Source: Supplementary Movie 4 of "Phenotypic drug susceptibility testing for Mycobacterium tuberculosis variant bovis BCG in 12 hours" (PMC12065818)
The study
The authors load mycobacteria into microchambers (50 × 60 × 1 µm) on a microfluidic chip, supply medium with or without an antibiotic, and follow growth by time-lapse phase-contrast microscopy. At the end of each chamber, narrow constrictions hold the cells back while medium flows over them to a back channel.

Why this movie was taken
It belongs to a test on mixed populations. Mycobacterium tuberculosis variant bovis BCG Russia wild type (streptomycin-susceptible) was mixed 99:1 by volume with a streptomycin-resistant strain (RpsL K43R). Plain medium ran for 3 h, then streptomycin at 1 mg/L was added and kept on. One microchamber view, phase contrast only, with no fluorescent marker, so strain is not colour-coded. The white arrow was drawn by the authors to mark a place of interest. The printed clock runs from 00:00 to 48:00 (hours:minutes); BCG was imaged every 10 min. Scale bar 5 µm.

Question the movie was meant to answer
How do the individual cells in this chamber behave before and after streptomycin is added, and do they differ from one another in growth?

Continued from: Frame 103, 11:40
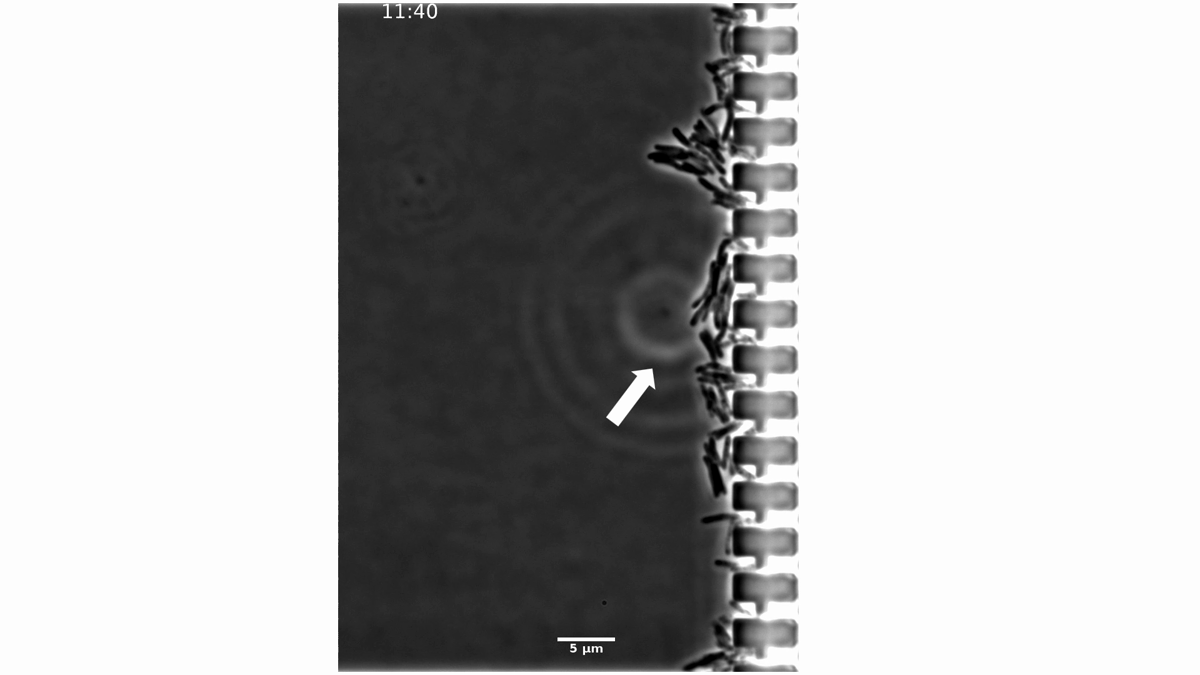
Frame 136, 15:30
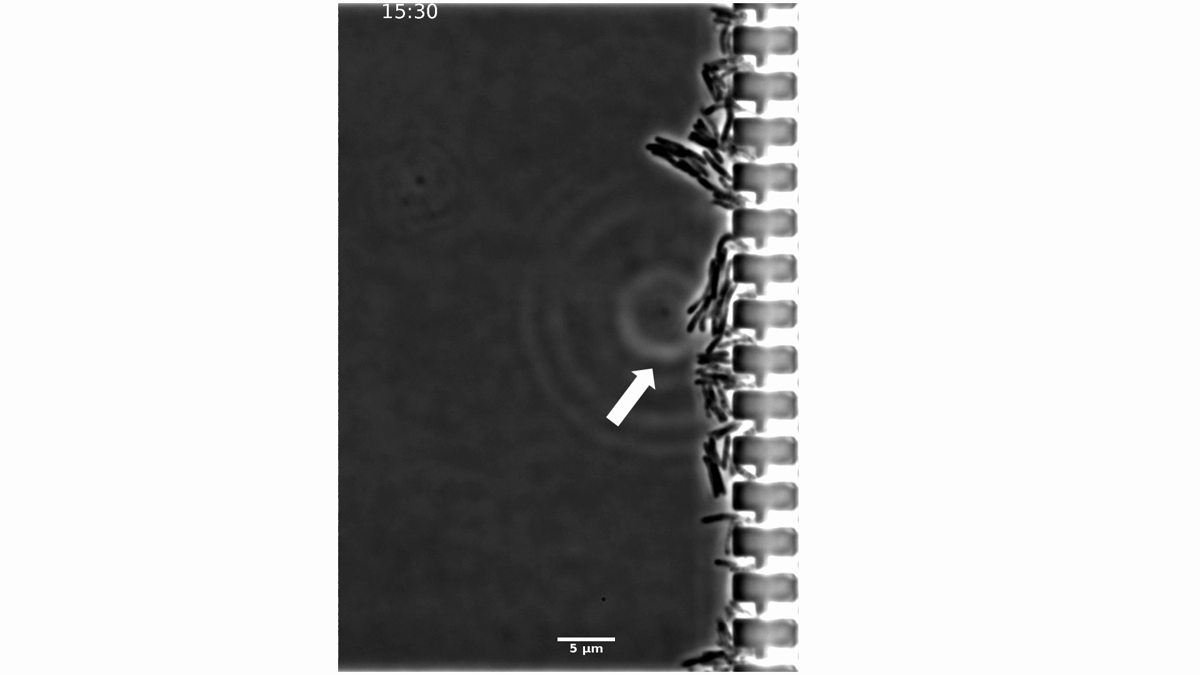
The bacilli in the large cluster reorganise about eleven hours into streptomycin without any net advance into the chamber. A rod that stuck out beside their fan folds in by 13:10, but the fan itself holds until about 13:50; by 14:10 the outer rods have swung into a nearly parallel, slanted bundle, while a few short rods split off and stay against the constrictions. The bundle then barely changes. So abrupt a rearrangement probably releases packing stress, though flow or an unresolved division snap could have triggered it.

Beside the ringed area, the steep rods below the buckled corner turn perpendicular to the constrictions by 12:20, and the tips above them creep about 0.5–0.7 µm along the row. Slow elongation could drive that creep, but so could sliding.

The lone projecting cell still shows no clear lengthening, although drug-free growth since the start should have added roughly a micrometre. It is probably slow or arrested, but streptomycin need not be the cause. No cell visibly lyses or clearly outgrows the others, so resistance remains undetermined.

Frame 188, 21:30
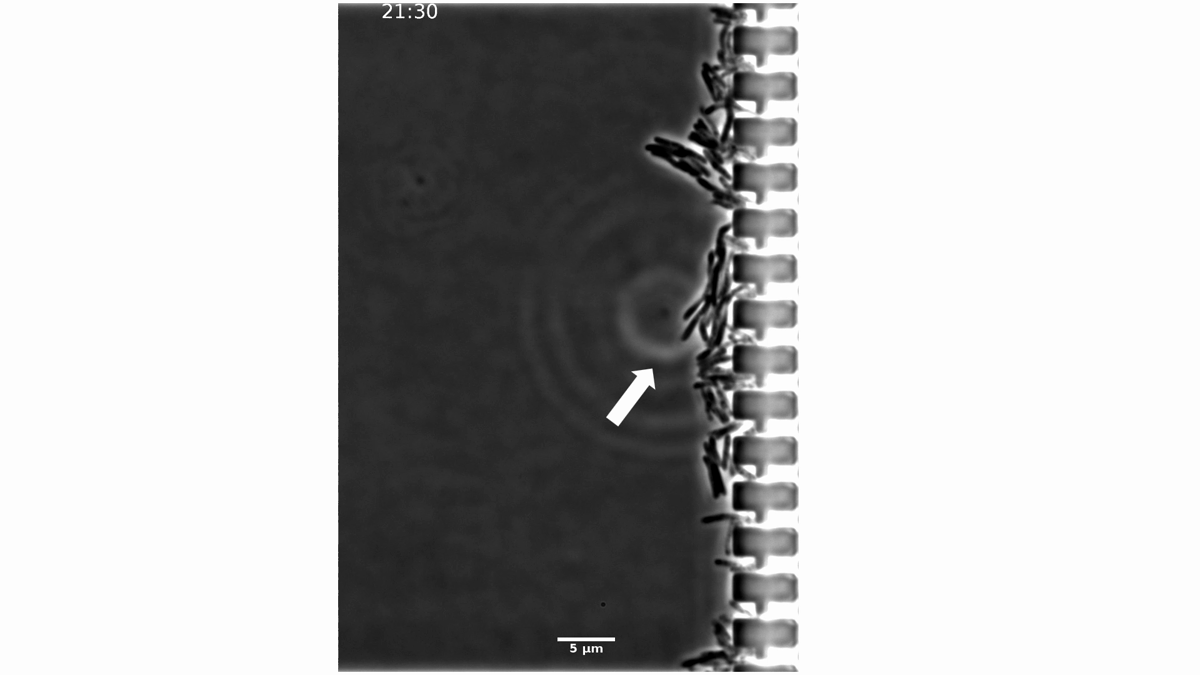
The bacilli are beginning to differ in growth after about 18 and a half hours in streptomycin: the group beside the arrowed area keeps extending while most others stand still. Its outermost rods push their tips steadily along the row and slightly into the chamber, by about 1 µm. Its opposite end reaches a little farther too, and the rods between slide into a longer, crossing bundle that crowds the short cells below. Gradual extension at both ends fits polar growth better than flow turning the rods. Drug-free BCG should add roughly 0.6 µm per rod in this time, so a few growing rods end to end could account for it.

The large cluster holds its outline and tips, so its cells are probably arrested or nearly so, as faulty proteins accumulate. The lone projecting cell also stays unchanged, and no cell visibly lyses. The extending group is now the best candidate to contain a resistant cell, but residual growth of susceptible cells remains possible until extension is sustained or divisions are resolved.

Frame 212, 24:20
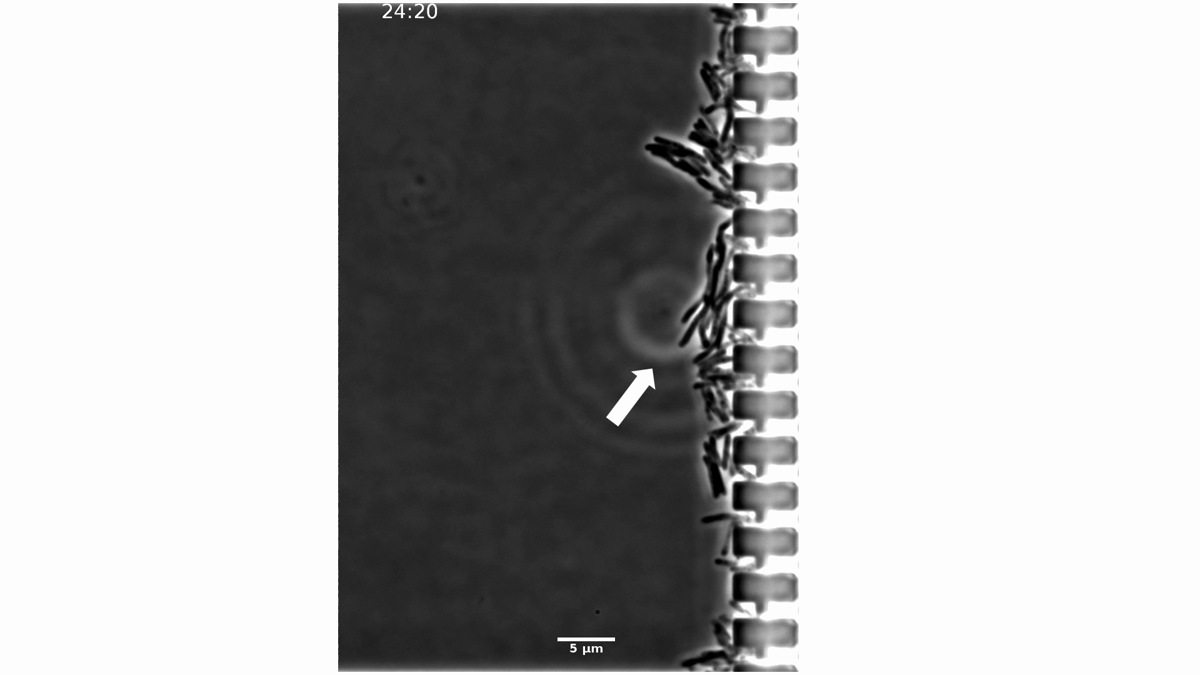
The group beside the arrowed area is still extending more than 21 hours into streptomycin, which strengthens the case that it holds at least one resistant cell. Its outermost rods keep advancing their tips along the row and slightly into the chamber, by roughly 0.7 µm, in small steps with no sudden jump. The opposite end creeps a few tenths of a micrometre the other way, and the crossing rods between slide a little farther apart. At BCG's drug-free pace each rod would gain about 0.3 µm in this time, so a few growing rods end to end could produce this. Flow would be less likely to push both ends outward, though sliding probably contributes.

The large cluster, the lone projecting cell and the sparse rods again hold their outlines, as expected if their protein synthesis is failing. They stay dark and intact, so they look arrested rather than lysed; whether they are dead cannot be told. No division is resolved, so which rods are growing remains unclear.

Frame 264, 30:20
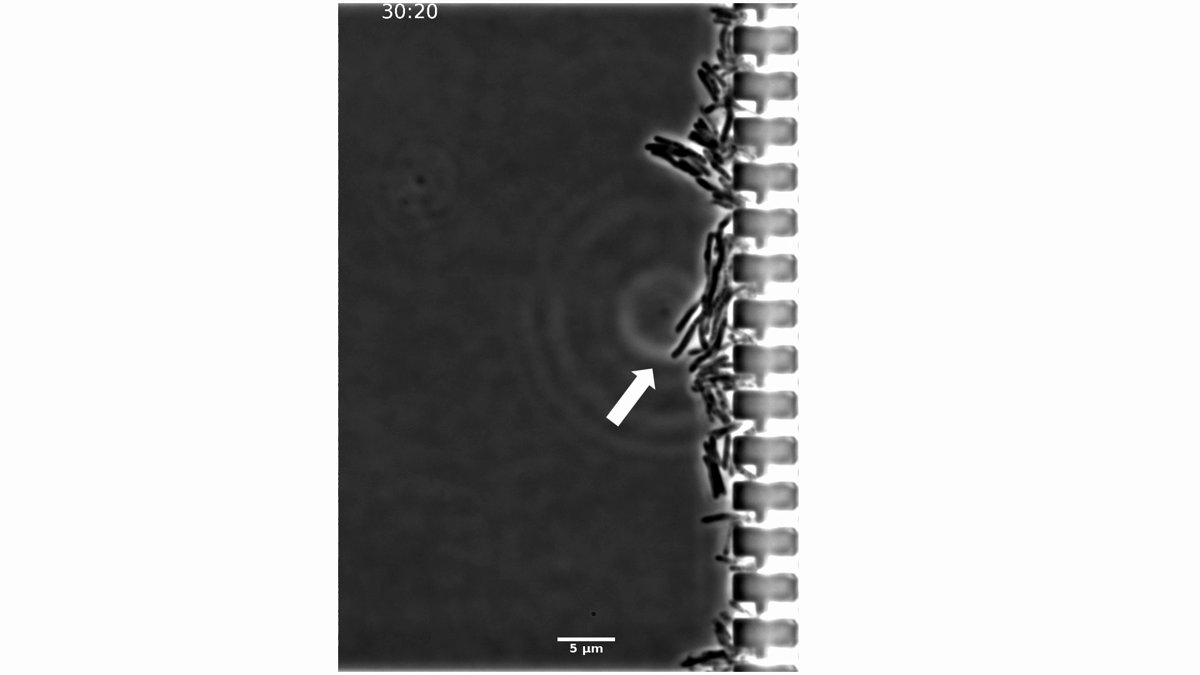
The group beside the arrowed area is still growing more than 27 hours into streptomycin, so a brief residual spurt in susceptible cells is becoming a poor explanation, and this group best fits the resistant cells that the authors' caption says the arrow indicates. Several of its tips advance in parallel. The outermost rod pushes about 1 µm along the row and into the chamber, and the oblique rod lying over the short cells moves out by about 0.8 µm. Between them a new slender tip emerges from the bundle at about 25:40–26:10 and lengthens steadily; it could be a growing rod sliding out or one pole of a recently divided cell. Drug-free BCG would add about 0.6 µm per rod in six hours, so near-normal elongation in several rods, plus some sliding, could account for this.

The opposite end extends too: a slender outer rod creeps about 1 µm up along its partner until its tip reaches the partner's bend. The change is gradual, as expected from polar growth, and no division is resolved.

The large cluster and the lone projecting cell remain unchanged, consistent with arrest. Among the short cells below the group, a round body a little under 1 µm across appears at 27:00 and stays. No rod is seen to burst or vanish with it, so it may be a carried-in particle or a bleb rather than proof of lysis.

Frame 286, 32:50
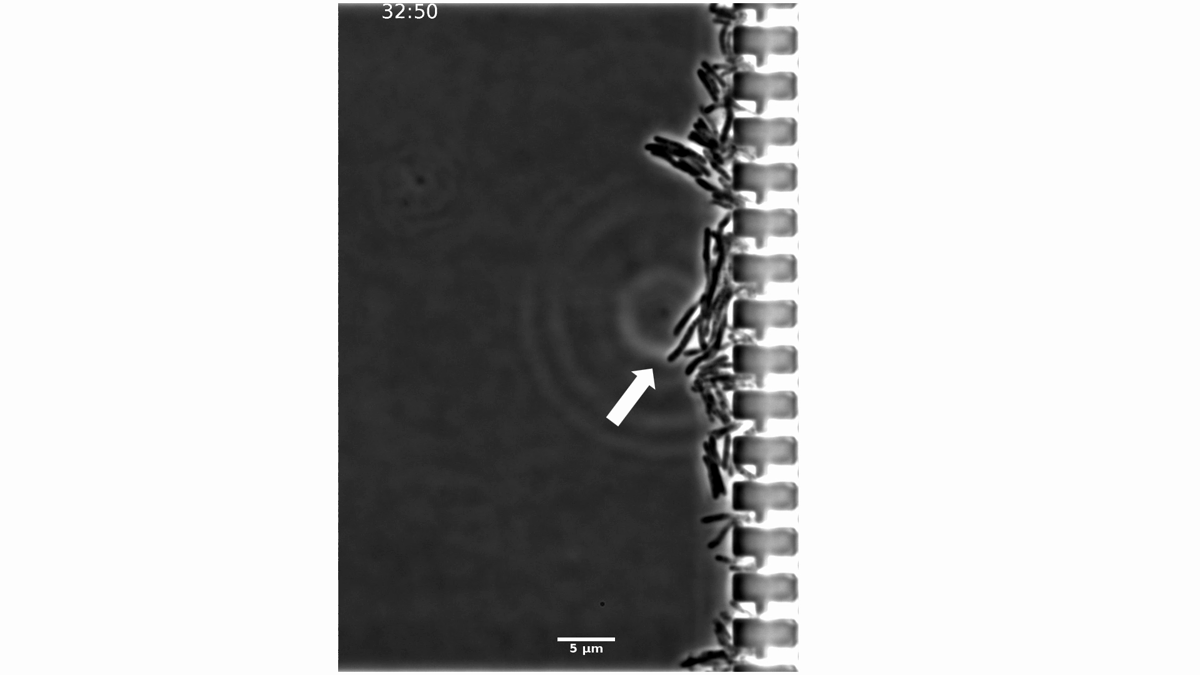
The group beside the arrow keeps elongating nearly 30 hours into streptomycin, further supporting the presence of resistant rods. Its outermost tip moves steadily along the row and into the chamber by roughly 0.5 µm, the oblique rod over the short cells gains about the same, and the slender tip between them also reaches farther out. At the opposite end the slender outer rod passes its partner's bend and pokes clear of it, a gain of about 0.5 µm. Drug-free BCG should gain about 0.3 µm per rod in this time, so growth plus some sliding would explain advances at both ends. Simple drift of the whole group would not, because the two ends move apart.

Below the lone projecting cell, a rod that had lain faintly against the constriction wall swings out obliquely between 30:50 and 31:30, mostly within one 10-minute step, and then changes little. That is too fast for growth; flow probably turned it, so it does not signal resistance. The large cluster and the lone cell remain unchanged and intact, still consistent with arrest. No division is resolved.

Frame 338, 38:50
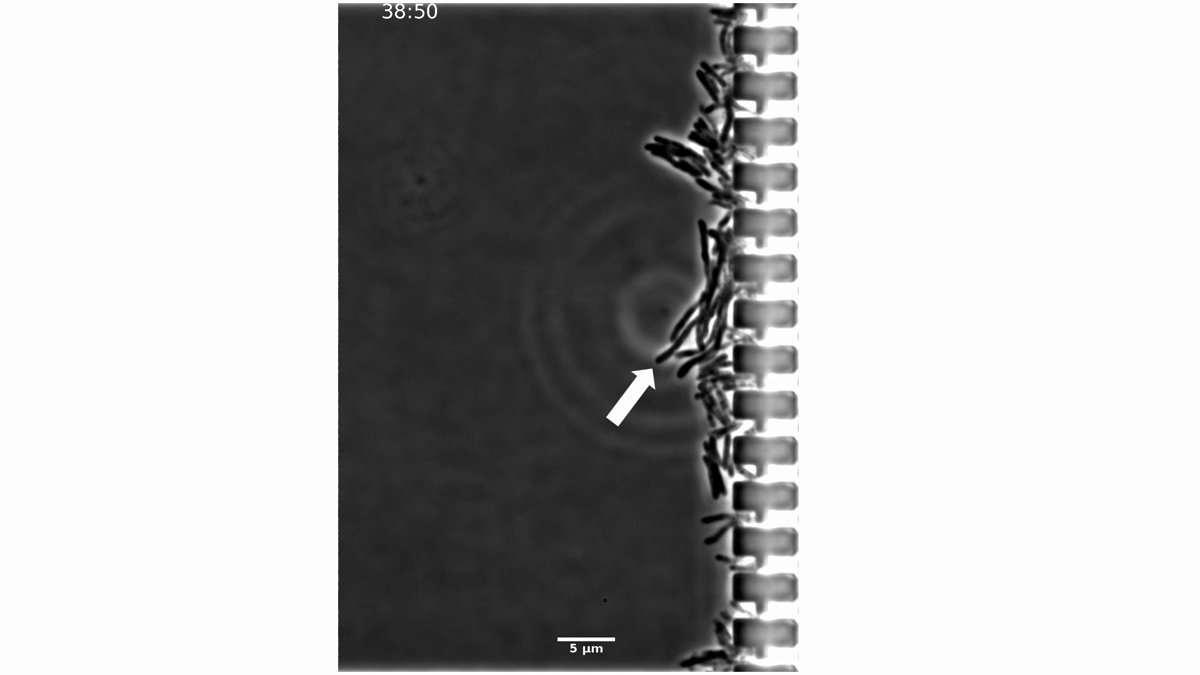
The group beside the arrow keeps growing almost 36 hours into streptomycin, still at both ends, as expected from polar elongation with intact protein synthesis. Its outermost tip advances gradually toward the chamber by about 1.1 µm, and the two more inward tips above the short cells each push out by about 0.7–0.8 µm. At the opposite end, the slender outer rod gains roughly 1 µm as it slides free of its partner and leans outward. Drug-free BCG should add about 0.6 µm per rod in six hours, so growth near the normal rate in several rods, plus some sliding, would be enough. At least one RpsL K43R cell, with descendants, is the most likely source, though no division is resolved.

The large cluster and the lone projecting cell keep their outlines and stay intact, consistent with lasting arrest rather than lysis. The oblique rod below the lone cell only tilts slightly, probably from flow.

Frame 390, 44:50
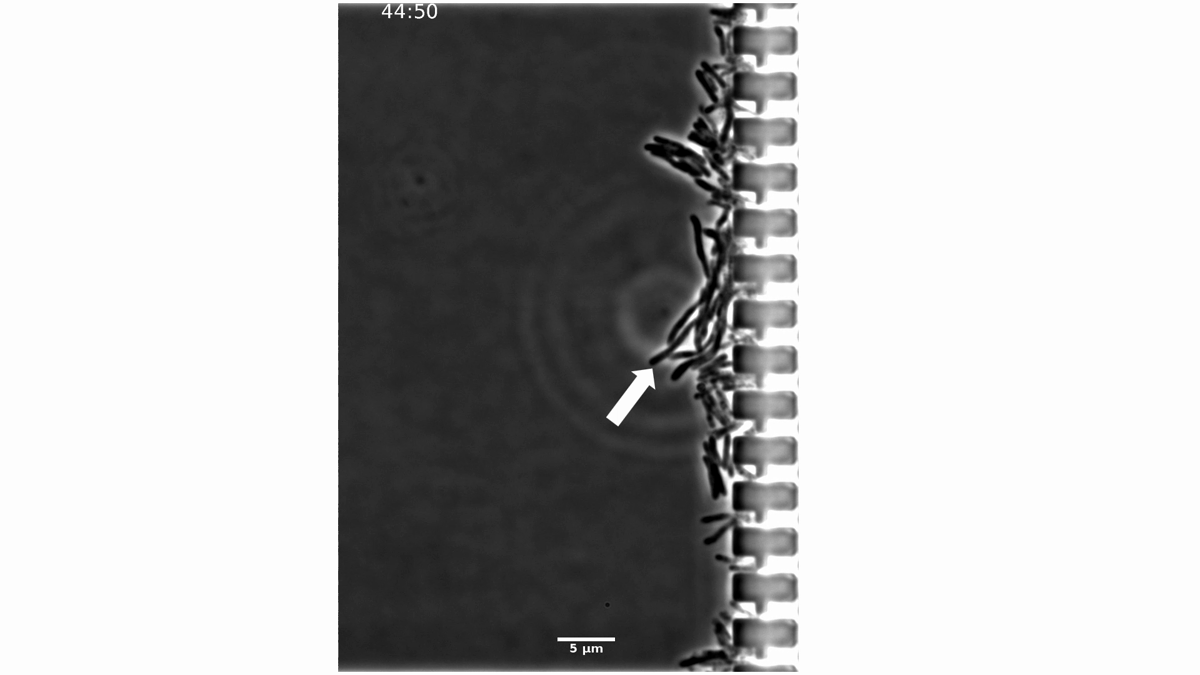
The group beside the arrow keeps growing almost 42 hours into streptomycin, still from both ends, so protein synthesis in at least some of its rods evidently continues. The outermost tip creeps about 0.5 µm into the chamber, the more inward rod pushes out by a similar amount above the short cells, and the rod at the opposite end extends and leans outward by 0.7–0.8 µm, widening the wedge between it and its partner. All three move gradually, which fits polar elongation; drug-free BCG should add about 0.6 µm per rod in this time.

The outermost tip advances less than in the previous six hours. That need not mean the drug is taking hold: less sliding could explain it, since the other two rods continue at about the expected pace.

The large cluster, the lone projecting cell and the sparse rods neither lengthen nor lyse, consistent with lasting arrest. Resistance (RpsL K43R) remains the best explanation for the difference, though how many rods carry it is unclear because no division is resolved.

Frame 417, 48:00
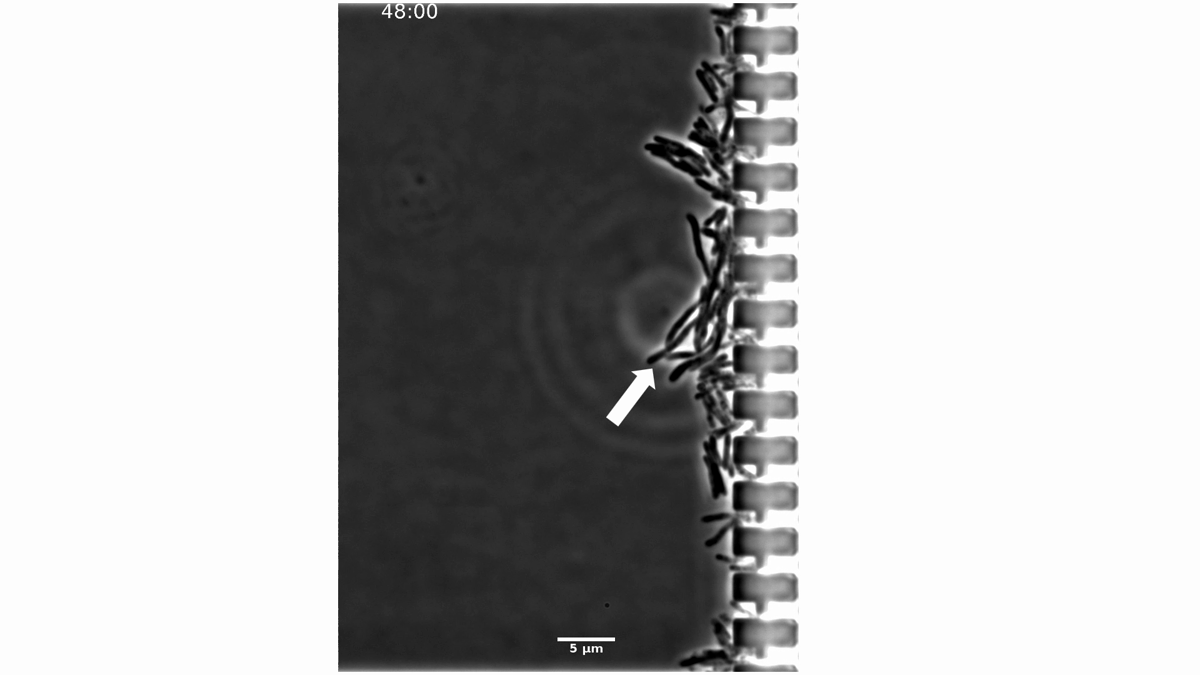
The group beside the arrow is still growing at the end of the recording, 45 hours into streptomycin, as expected if some of its ribosomes remain accurate under the drug. Its outermost tip and the more inward rod above the short cells each creep about 0.2–0.3 µm outward, close to the 0.3 µm a drug-free BCG rod should add, and the leaning rod at the opposite end gains about 0.3 µm toward the chamber.

Just beyond that end, a thin rod held at the foot of the large cluster swings down between about 46:20 and 47:20, from projecting into the chamber to lying beside the growing group. It sweeps through a wide angle in an hour without clear lengthening, so it is being turned, by flow or by its neighbours, and is not new growth.

The large cluster, the lone projecting cell and most sparse rods again neither lengthen nor lyse. Over the whole movie, most cells slowed to apparent arrest within roughly a day of drug exposure, while this one group kept extending. At least one RpsL K43R cell probably explains it, in line with the authors' arrow. Phase contrast cannot confirm genotype, count resistant rods, or show whether the arrested cells are dead.

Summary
BCG bacilli held against the constrictions grow slowly at their poles, so only hours of accumulated elongation become visible. Streptomycin makes susceptible ribosomes misread, whereas K43R RpsL prevents this. During the drug-free 3 h, cells mainly settled and pivoted. After drug arrived, several crowded groups still spread. The large cluster's tips moved about 3.5 µm into the chamber by 11:40, partly by pivoting, and the group at the far lower corner also reached outward. The large cluster swung into a slanted bundle between 13:50 and 14:10 and then held its outline to 48:00, so its cells probably arrested after roughly 9–11 h of drug. Sparse cells showed little change in length, although a few swung on their anchored ends. The group beside the arrow kept extending: the distance between its outermost tip and the tip at its opposite end grew from about 6 µm at 11:40 to 11 µm at 30:20 and 13.5 µm at 48:00, mostly gradually. At least five of its tips advanced, as polar growth of several rods plus sliding would produce. No rod visibly lysed; a round body under 1 µm that appeared among the short cells at 27:00 is of unclear origin.

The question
The movie answers it partly. Cells clearly differ under drug: frames 11:40, 30:20 and 48:00 show the large cluster nearly unchanged in reach while the arrowed group lengthens. Frames 00:00 and 11:40 show that more than one group expanded first, so arrest was delayed. Growth before streptomycin is poorly answered, because 3 h adds only about 0.3 µm per rod and repositioning hides it. At least one RpsL K43R founder probably explains the sustained growth, and the authors' caption says the arrow indicates resistant cells. In their companion movie of the same mix, an arrowed clump lying apart from the rest roughly doubled in area every 17 h under the drug, so such growth does not depend on crowding. Here phase contrast cannot confirm genotype, overlapping rods prevent tracking of individual cells and divisions, and intact arrested cells may be alive or dead.

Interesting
The growing group contains long, gently curved rods at 48:00, longer than most arrested cells, and no division was resolved. Delayed septation or unseparated end-to-end sisters could explain this; the isolated clump in the companion movie also grows as crossing, touching rods. I am moderately sure of the length, unsure of the cause. A membrane or fluorescent D-amino acid stain would show septa, and a pure resistant culture, with and without drug, would show whether streptomycin matters.

The lone projecting cell showed no clear lengthening, even while crowded groups spread early on. It may have been dormant or damaged before treatment. I am fairly sure it hardly grew, unsure why. A longer drug-free lead-in and a viability reporter would test this.

Arrested cells in the large cluster kept dark, sharp outlines for over 30 h. Streptomycin may kill without lysis, or some cells may survive. I am confident that these cells did not lyse, not about their viability. Drug washout with regrowth imaging, plus propidium iodide, would distinguish these.

